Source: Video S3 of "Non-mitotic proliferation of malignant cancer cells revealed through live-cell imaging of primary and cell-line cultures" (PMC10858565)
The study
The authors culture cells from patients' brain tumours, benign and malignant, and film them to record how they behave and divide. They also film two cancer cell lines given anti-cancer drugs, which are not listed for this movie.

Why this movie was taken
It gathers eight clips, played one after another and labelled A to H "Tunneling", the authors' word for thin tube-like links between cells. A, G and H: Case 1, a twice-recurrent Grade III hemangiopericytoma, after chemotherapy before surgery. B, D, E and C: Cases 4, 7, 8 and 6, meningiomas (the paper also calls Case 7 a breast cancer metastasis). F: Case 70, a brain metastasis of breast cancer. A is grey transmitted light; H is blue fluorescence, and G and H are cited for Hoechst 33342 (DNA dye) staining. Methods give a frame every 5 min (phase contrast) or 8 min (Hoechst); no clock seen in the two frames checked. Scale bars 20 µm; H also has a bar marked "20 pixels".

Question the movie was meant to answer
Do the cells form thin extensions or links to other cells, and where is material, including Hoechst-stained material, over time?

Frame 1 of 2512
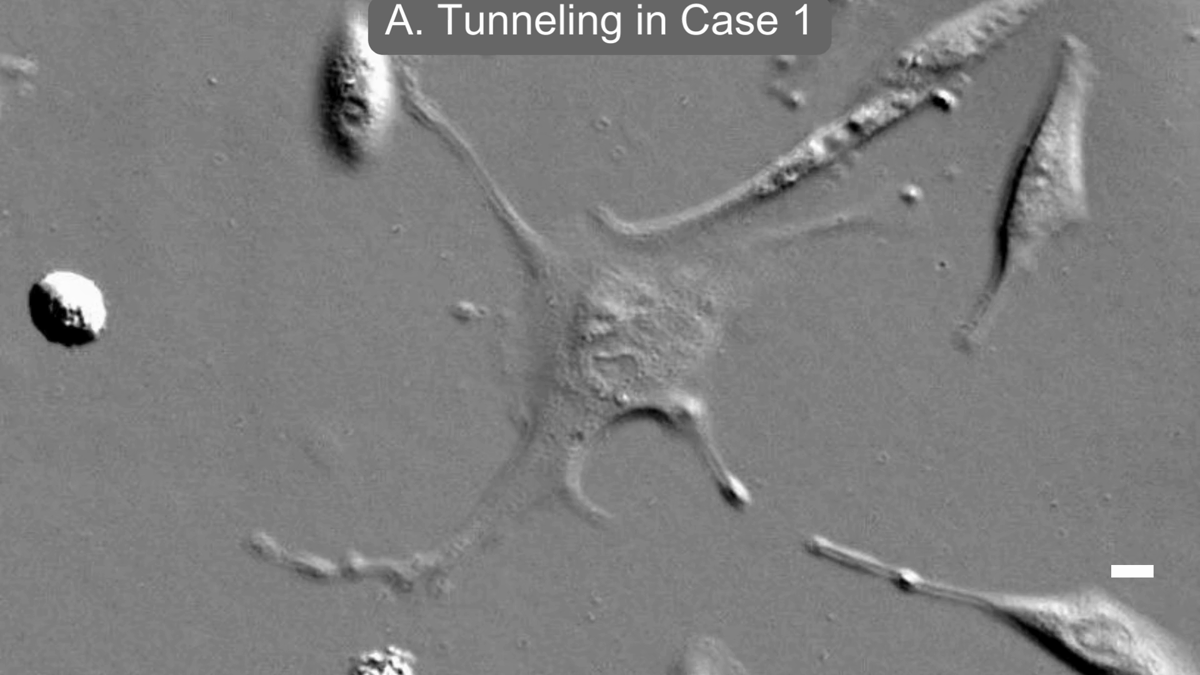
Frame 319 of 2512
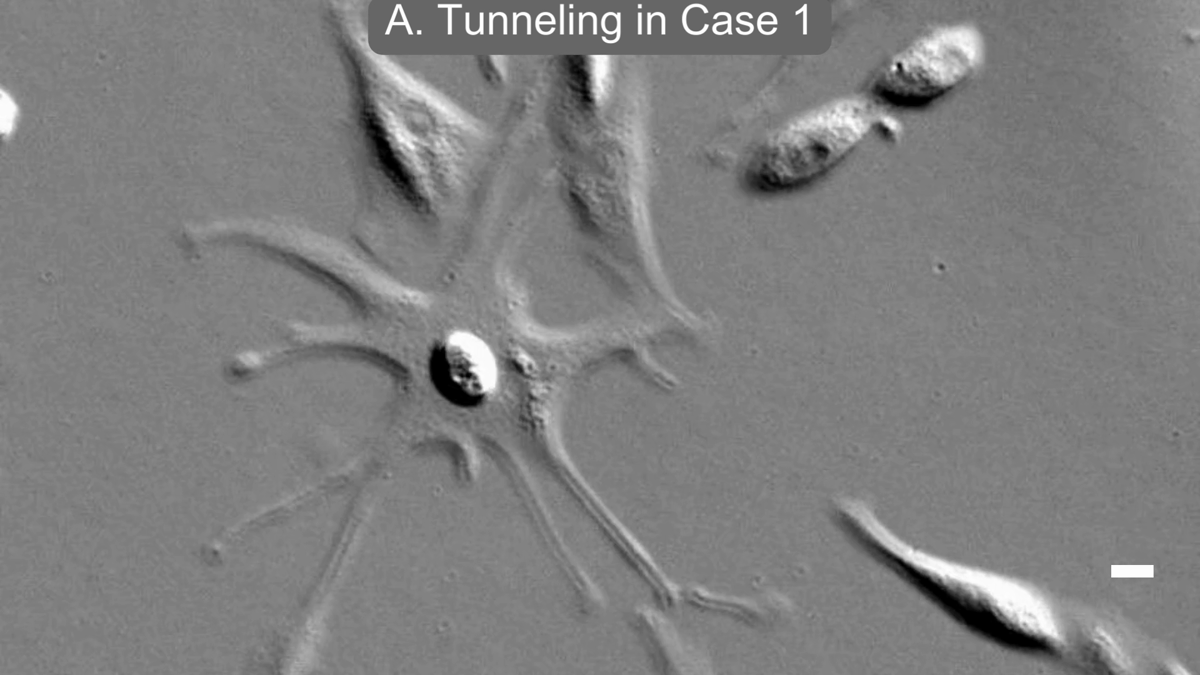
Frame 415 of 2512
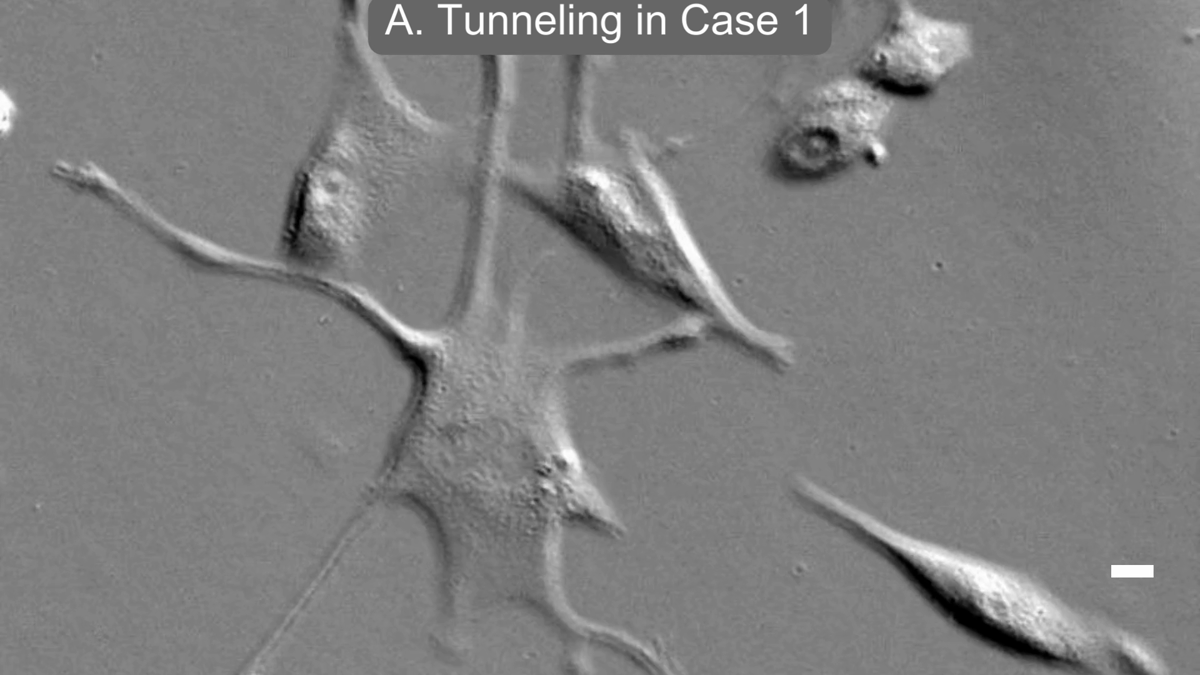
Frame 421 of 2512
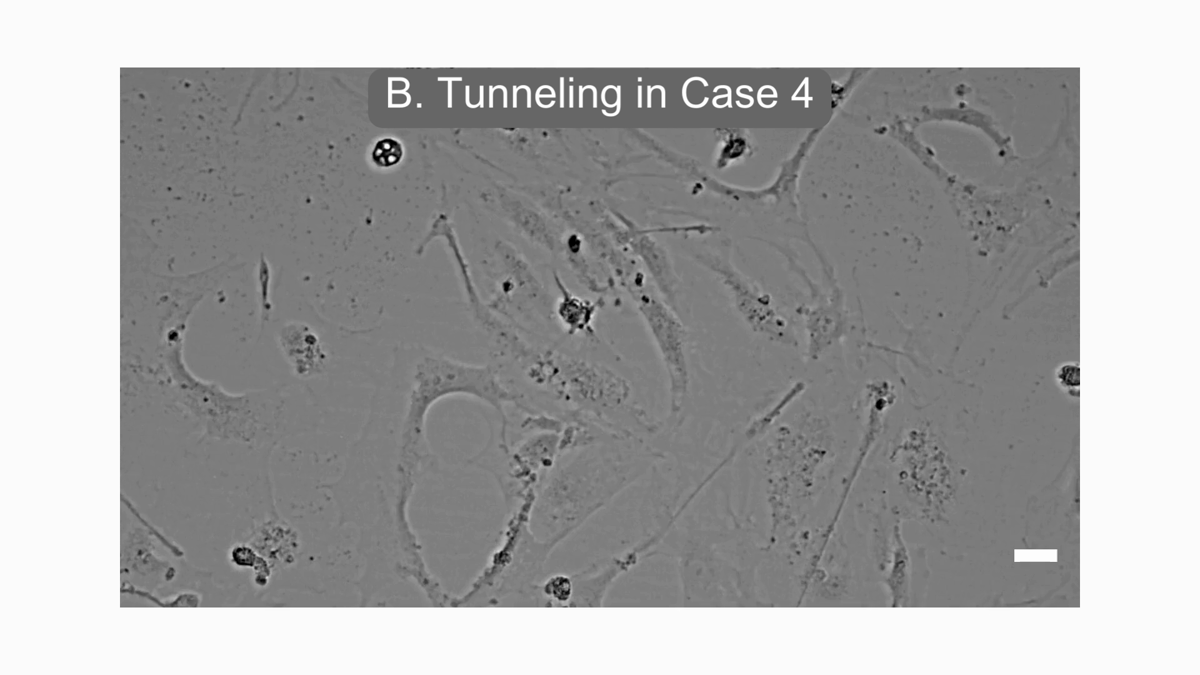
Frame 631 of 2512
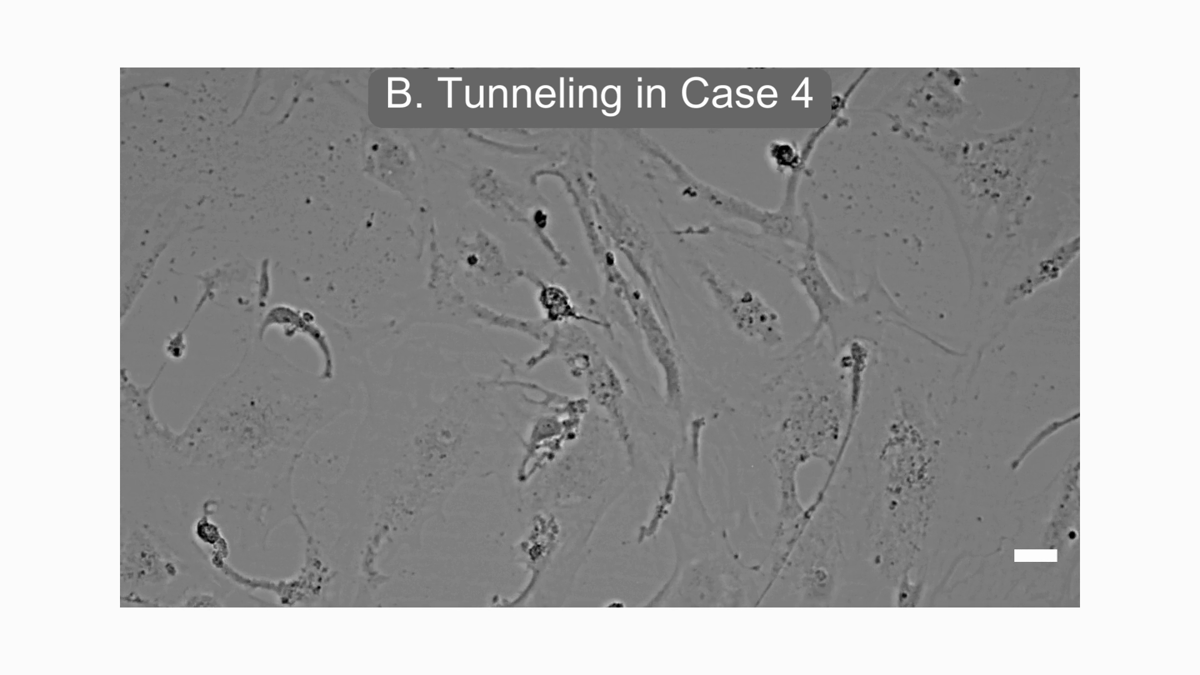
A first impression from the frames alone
Repeated rounding of the cell body while the arms and spread margin stay attached, with no visible division. Seen: a compact refractile body stands on the flat cell at 72, is domed and less refractile at 144, strongly refractile at 215, a flattened oval at 287, refractile again at 319 and flat by 359. Arms and granular margin stay spread, and no second cell arrives or leaves in the sampled frames. Established: ordinary mitotic rounding usually withdraws most of the margin and ends in two daughters or exit. Inference: this could be repeated mitotic attempts with slippage after chemotherapy, contractile cycling of the cell centre, or a living cell held in or on the host. Three rises in one cell are hard to explain as one normal division.

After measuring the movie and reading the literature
A tumour cell's centre balls up three times
In one cell from one treated patient's tumour (1 of 1 examined), a tight ball forms in the centre and vanishes three times with no division seen while the surrounding arms stay spread; whether the ball is the cell's own body or a second cell is untested, and the paper mentions the clip only as "particles of cellular material" popping in and out.

What cannot be settled comes first. This clip has no nuclear or membrane label, and only every fifth frame is available, so whether the ball is the cell's own body or a second body, and what drives it, is untested. Everything below concerns one cell.

That cell, large and many-armed, from a recurrent hemangiopericytoma, begins as a flat granular sheet. A bright compact ball forms in its centre and disappears three times. It exceeds 3,000 px at frames 81-106, 171-261 and 301-336 and drops to zero or near zero between (a check agrees). Nearby cells stay sharp by eye. The sheet remains: texture around the ball is about twice background in 7 of 7 ball frames, and one arm lengthens during the second ball, though others retract. No division is visible by frame 416.

The first reader was right, with one correction. The oval at 287 begins the third rise. The second ball ended abruptly at 261, when a smooth ellipsoid on a thin neck appeared beside a crumpled remnant, gone one kept frame later. This could be an expulsion, a bleb or passing debris.

Each rise starts as a diffuse thickening or patch in the host's centre, and no cell is seen arriving. I favour repeated rounding and respreading of one cell's central body (about 55%). Several results count against it: the ball has a sharp edge, shifts about 60 px within the host, ends once as a necked ellipsoid, and the host nucleus cannot be identified in either state. A second cell or fragment is therefore a serious rival (30%). Repeated mitosis with slippage is weak (10%): ball 3 starts about 20 movie frames after ball 2 collapses. At about 4.3 movie frames per image, measured in a companion clip, that is about 70 min at 15 min per image, as Fig. 3A suggests, or about 25 min at the stated 5 min. Neither allows another cell cycle (established knowledge). Clip A's own clock is inferred.

The cycle was found in 0 of 4 other movies, coarsely sampled; Video S2B has a partial likeness, and Video S5 cells round with most of the margin withdrawn.

The source paper cites this very clip for "particles of cellular material that moved around the cytoplasm and popping in and out of the parent cell", a reading closer to the second-cell rival. Figs 2, 3 and 4 do not show this cell. Keeping arms during mitosis is known (PMC7619237), as is interphase rounding (PMC10165398, abstract). What is left is a count and timing in one unlabelled cell. Interest is modest.

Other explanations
1. A second cell or cell fragment on or in the host (closest to the authors' "popping in and out"): 30%. For: sharp sphere, movement within the host, active host arms outside it, necked ellipsoid at 261, cannibalism reported in these cultures. Against: no arrival or departure at 5-frame sampling; diffuse rises in the host centre. Needed test: membrane label or the unkept frames; not available.
2. Repeated mitotic entry with slippage: 10%. For: refractile ball, pre-surgery chemotherapy, failed mitosis and endomitosis counted in Case 1 (Fig. 4), and protrusions can persist in mitosis (PMC7619237). Against: the gap between balls 2 and 3 is too short for a new cell cycle on either clock; no furrow, chromosomes or new nuclei seen, though they could be missed without a label. A single ball could still be mitotic. Needed test: chromatin or cyclin B reporter; not available.
3. Large bleb, or focus and debris, for the whole series: 5%. Focus is unlikely because nearby cells stay sharp by eye. A bleb, shed piece or passing debris remains possible for the one ellipsoid at 261.

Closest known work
PMC10858565 (source; passages and Figs 2-4 opened) is nearest: same clip, described as particles popping in and out. Left over: the count of three, the timing, the retained margin and the rounding reading, all in one cell.
PMC7619237 (passages opened): "isomorphic" mitosis, where protrusive cells keep and even extend protrusions through mitosis. Same: arms retained and growing. Differs: those cells evade rounding and divide; here the centre is a sphere and no division is seen.
PMC10165398 (abstract only): interphase rounding on partial loss of adhesion; differs: not repeated spontaneous cycles.
PMC5624876 (abstract only): staged entosis in adherent lines; bears on the second-cell rival.
PMC7098889 (abstract only): mitotic slippage; bears on that rival.

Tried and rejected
Splices, repeated frames: none. Focus shift: judged unlikely by eye, not measured. Whole-cell textured footprint: segmentation saturated, discarded. Search for a separate host nucleus: undecided, none clear in either state. Video S1B ball: breaks into a ring of droplets, a different event. Strict period: not supported, balls last about 25, 90 and 35 movie frames. First scale-bar and arm plot failed, redone in a check.

